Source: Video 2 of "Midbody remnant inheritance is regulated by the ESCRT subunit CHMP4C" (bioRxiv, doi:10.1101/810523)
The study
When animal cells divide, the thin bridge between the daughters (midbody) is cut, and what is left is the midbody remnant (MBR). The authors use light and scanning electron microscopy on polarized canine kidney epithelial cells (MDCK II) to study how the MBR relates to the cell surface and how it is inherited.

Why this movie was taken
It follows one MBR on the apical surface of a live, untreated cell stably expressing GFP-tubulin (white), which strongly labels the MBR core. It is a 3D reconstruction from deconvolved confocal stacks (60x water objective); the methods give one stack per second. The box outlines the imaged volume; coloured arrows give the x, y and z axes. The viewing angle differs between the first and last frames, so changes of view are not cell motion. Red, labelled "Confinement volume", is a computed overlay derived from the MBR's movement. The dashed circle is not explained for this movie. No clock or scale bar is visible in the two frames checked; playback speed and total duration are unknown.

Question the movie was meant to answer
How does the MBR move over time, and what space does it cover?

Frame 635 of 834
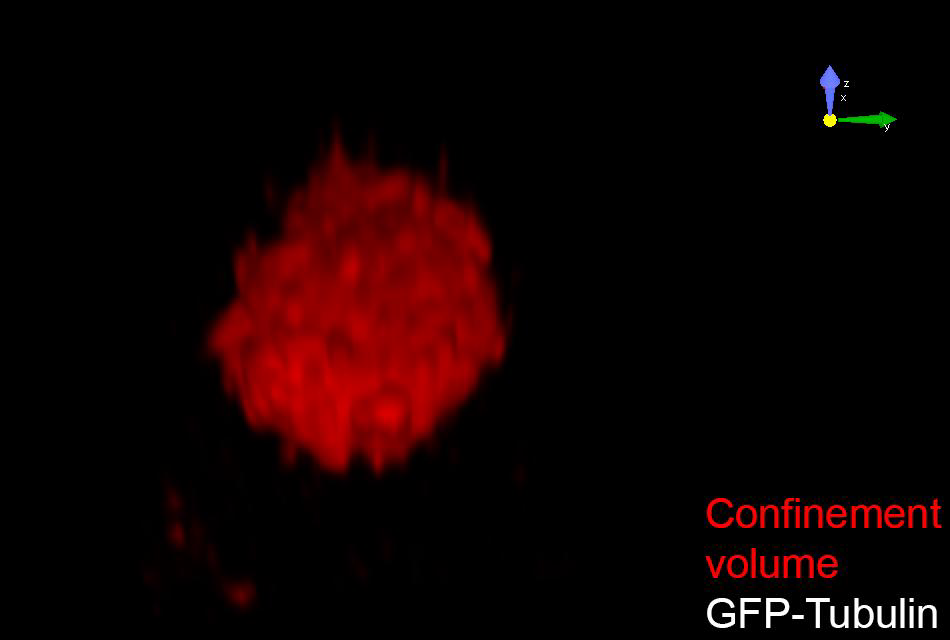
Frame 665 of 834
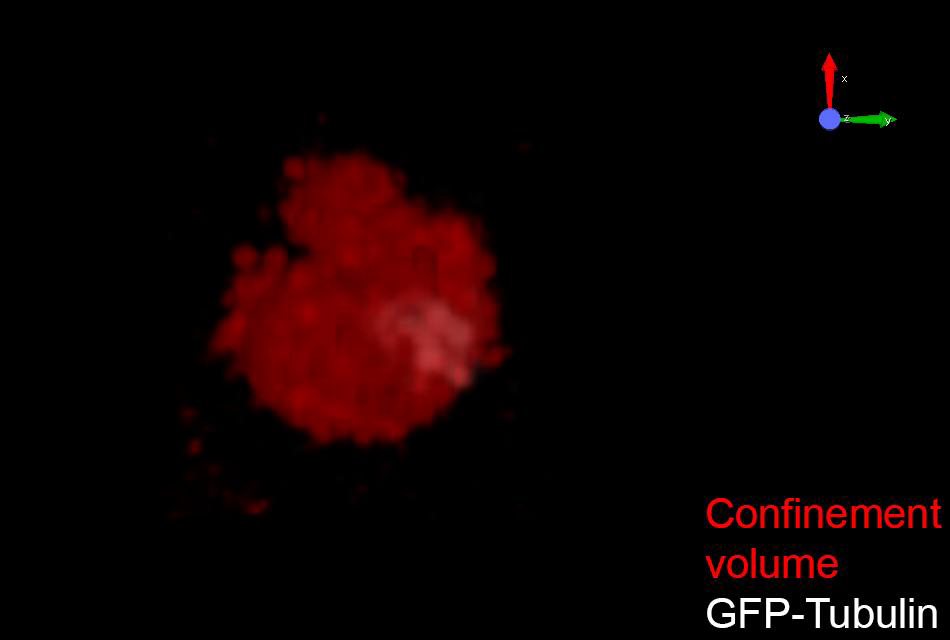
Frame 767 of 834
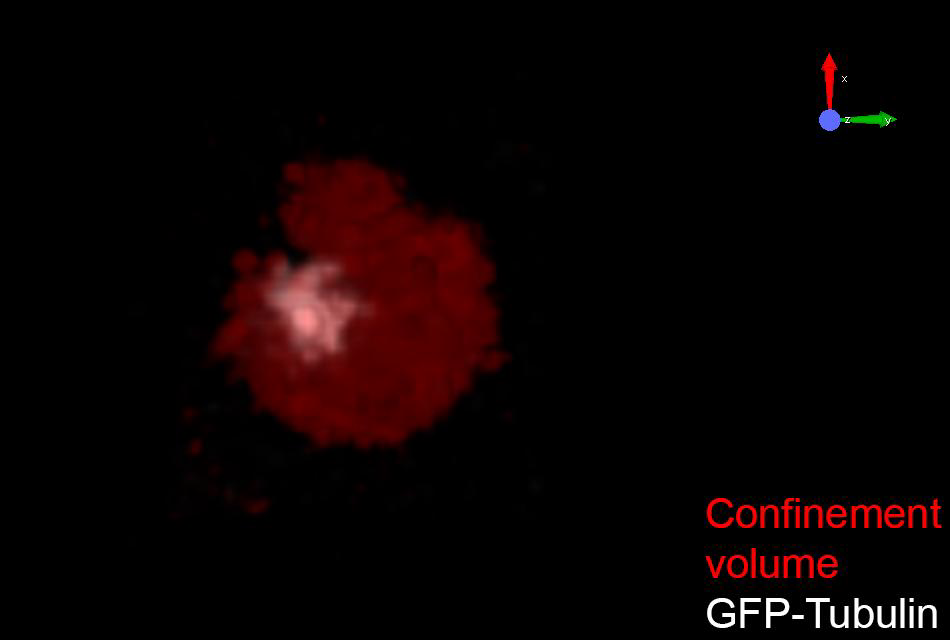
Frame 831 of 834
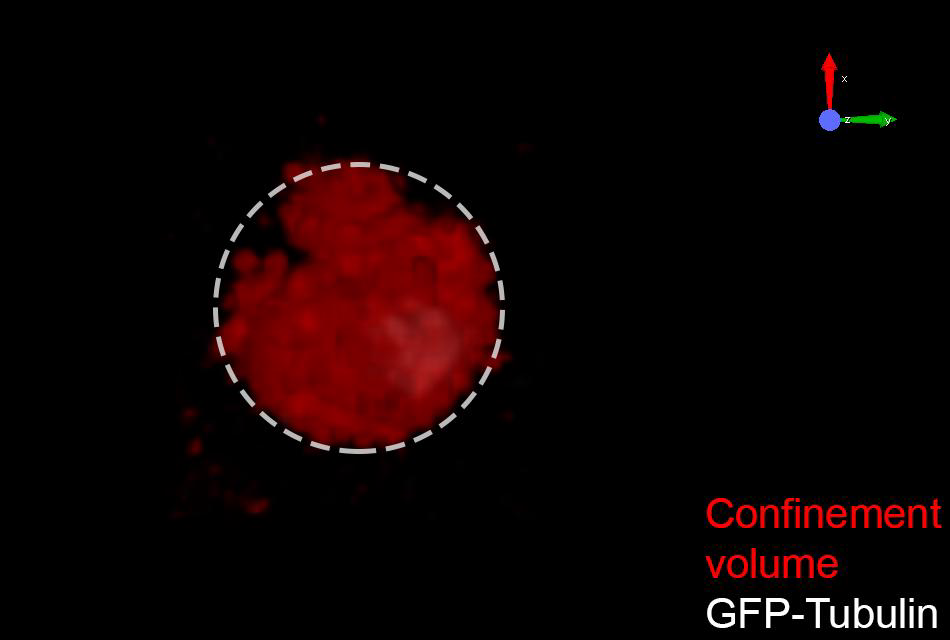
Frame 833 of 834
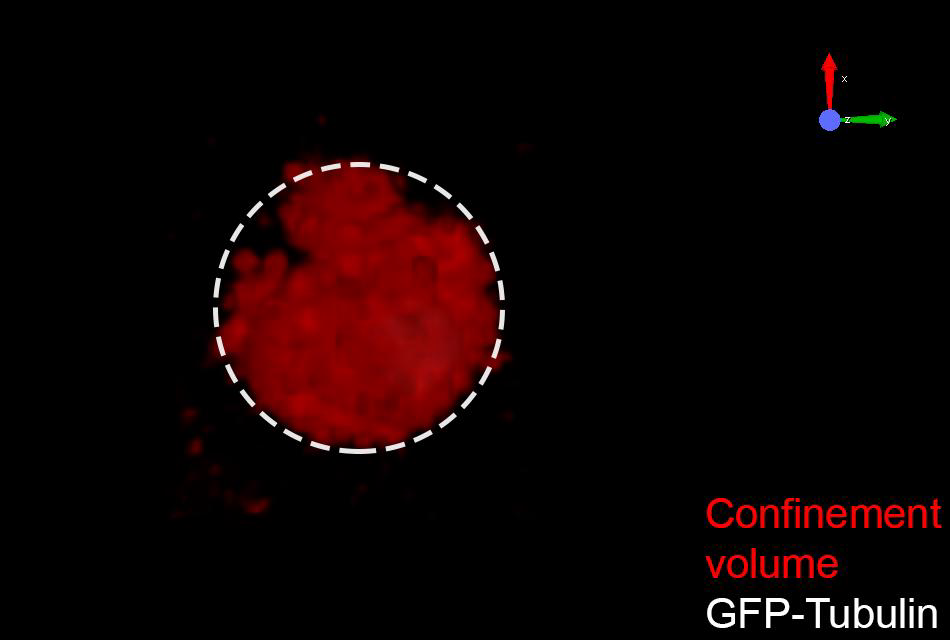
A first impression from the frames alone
Long stays away from the centre and effective drag about ten times that of water: a soft stalk in plain fluid is not enough. Seen: the core stays about 12 s in the lobe (101-113 s) and about 15 s mainly on one flank (119-134 s), while its measured displacement (notes) is about 0.4 µm after 1 s and levels off near 1.1 µm by about 18 s. Inference: treated as planar thermal motion on a spring, these values give an effective diffusion near 0.04 µm²/s, about a tenth of that expected for a free micron-sized body, and a relaxation time of roughly 7 s. A spring this soft acting on a micron-sized body in water should relax in about 1 s. Something seems to slow the remnant: a dense glycocalyx, brushing against microvilli, brief adhesion, or drag at the stalk base. This would be a distinct second interaction with the apical surface besides the tether.

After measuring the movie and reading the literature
Tethered midbody remnant lingers, then roams more freely
In two filmed cells, a leftover of cell division tied to the cell surface wandered more slowly than a soft stalk in water would allow, and in one of them it pointed one way for about two minutes before swinging round, so its freedom to move changed over time; the cause is untested.

The tests that would identify a cause, namely faster imaging, beads beside the remnant, or removal of glycocalyx or microvilli, cannot be run on these files. One test of my own first reading, that the remnant jumps between spots, came out against it.

The first reader saw a midbody remnant stay off-centre for 10-15 s and relax more slowly than a micron-sized body on a soft stalk in water should. In this one remnant that is real. The side clip runs backwards and the top clip forwards, both covering only the last 90 s, but the reader's times hold. The remnant sits in the lobe at 101-113 s and mainly on one flank at 119-136 s, drifting along it. Displacement is 0.35-0.40 µm after 1.2 s and 0.9-1.0 µm by 18 s. A single-spring fit to this half gives 7-12 s and excludes 1 s; simulated remnants relaxing in 1 s make such a stay in 0.3% of cases. The earlier half is narrower and fits about 1.7 s, loosely, so 7 s is not a fixed property.

Is this constant high drag? In Video 2 alone it could be. One step of 1.14 µm is too large for a single relaxation time, but it is 1 of 73, and without it the rest is unremarkable (p = 0.16-0.17). Video 6, a second remnant with a nearly fixed base, says more. It points one way for 115 s, then turns through some 240 degrees in about a minute. No constant angular mobility tried gives both (p below 0.001), though the hold was picked after viewing, and alone could occur by chance at low mobility (p up to 0.25). Its later plateaus are borderline and its steps Gaussian. The one-step swing looks alike in both phases while the slope of the displacement curve differs four to five fold, so a cage and a spell of higher drag cannot be told apart. A third remnant, in Fig. S3D, takes large one-second steps: slowness is not general.

I conclude that slow wandering is seen in 2 of 2 movies that can show it, and a change of freedom with time in 1 of 2. A stalk with several strands or brief adhesion, which the reader listed, would fit; neither is tested. Apparent one-step diffusion of 0.03-0.04 µm²/s lies below a computed 0.2-0.5, but one-second stacks may hide faster motion.

The paper uses the motion only to show confinement; Fig. 5F displays the long hold without comment. Viruses switching between confined and free motion on cell surfaces are known. I found no such account of a tethered remnant. The 81 one-second trajectories behind Fig. S3E could settle how common it is.

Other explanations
1. One constant high drag (glycocalyx, microvilli), the reader's main idea: 25%. For: apparent first-step D 0.03-0.04 µm²/s in Video 2 against a computed 0.2-0.5 for a 0.4-0.7 µm-radius pivoting body near a wall, expected relaxation 0.5-1.3 s; without its largest step Video 2 fits one time constant; Video 6 after 119 s looks like ordinary diffusion. Against: Video 6 hold plus release; in Fig. S3D a third remnant crosses much of its circle in single one-second steps (by eye), so slowness is not general. 'Ten times' is insecure: scale, wall, pivot and one-second blur.
2. Active movement of cortex or stalk base: 15%. For: nothing excludes it in Video 2, where the base is not visible, and the low pool in Video 6 shifts by about 20 px. Against: that shift is small beside the remnant's sd of 46 and 35 px.
3. Plain fluid plus soft stalk: 3%. With 1 s relaxation such a stay occurs in 0.3% of simulations. Not excluded for the first half of Video 2 alone.
4. Flow or display artefact: 7%. A freed remnant moves tens of µm on a directed path (Fig. S3F), so flow is possible; clip order and repeats were checked.

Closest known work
Nearest opened: PMC9412521 (passages): HSV-1 particles on living cells switch several times between immobile, confined and free motion, with heparan sulfate favouring confinement. Same: intermittent holding of a particle at a cell surface. Differs: virus, no membrane stalk. PMC13507399 (passages): HPV16 on grafted glycosaminoglycans, nearly always confined, rarely free. PMC12712889 (passages): cites tetherin as retaining midbody remnants, a known possible second link; no motion. PMC7873843 (passages): same group's review, stalk and slow travel to the apical centre; what propels it left open. PMC8361273 (abstract only): CLEM protocol. Source preprint opened. Left as new: the second-scale relaxation of a tethered remnant and one hold-and-release (1 of 2 remnants); in 10 searches or fewer I found neither reported.

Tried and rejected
Stepwise jumping: withdrawn; Video 2 rests on 1 of 73 steps and Video 6 steps are Gaussian. 'Mobility unchanged between held and free' (my earlier reading of): withdrawn; slopes differ four to five fold. Three dwell plateaus in Video 6: only the first is kept. Side and top clips as independent records: rejected. One 7 s relaxation for the whole record: not established. Tenfold drag as a measurement: not adopted. Lobe MSD as proof of caging: weak. Video 6 in µm²/s: not relied on, no scale bar. Fig. S3D steps: by eye only.

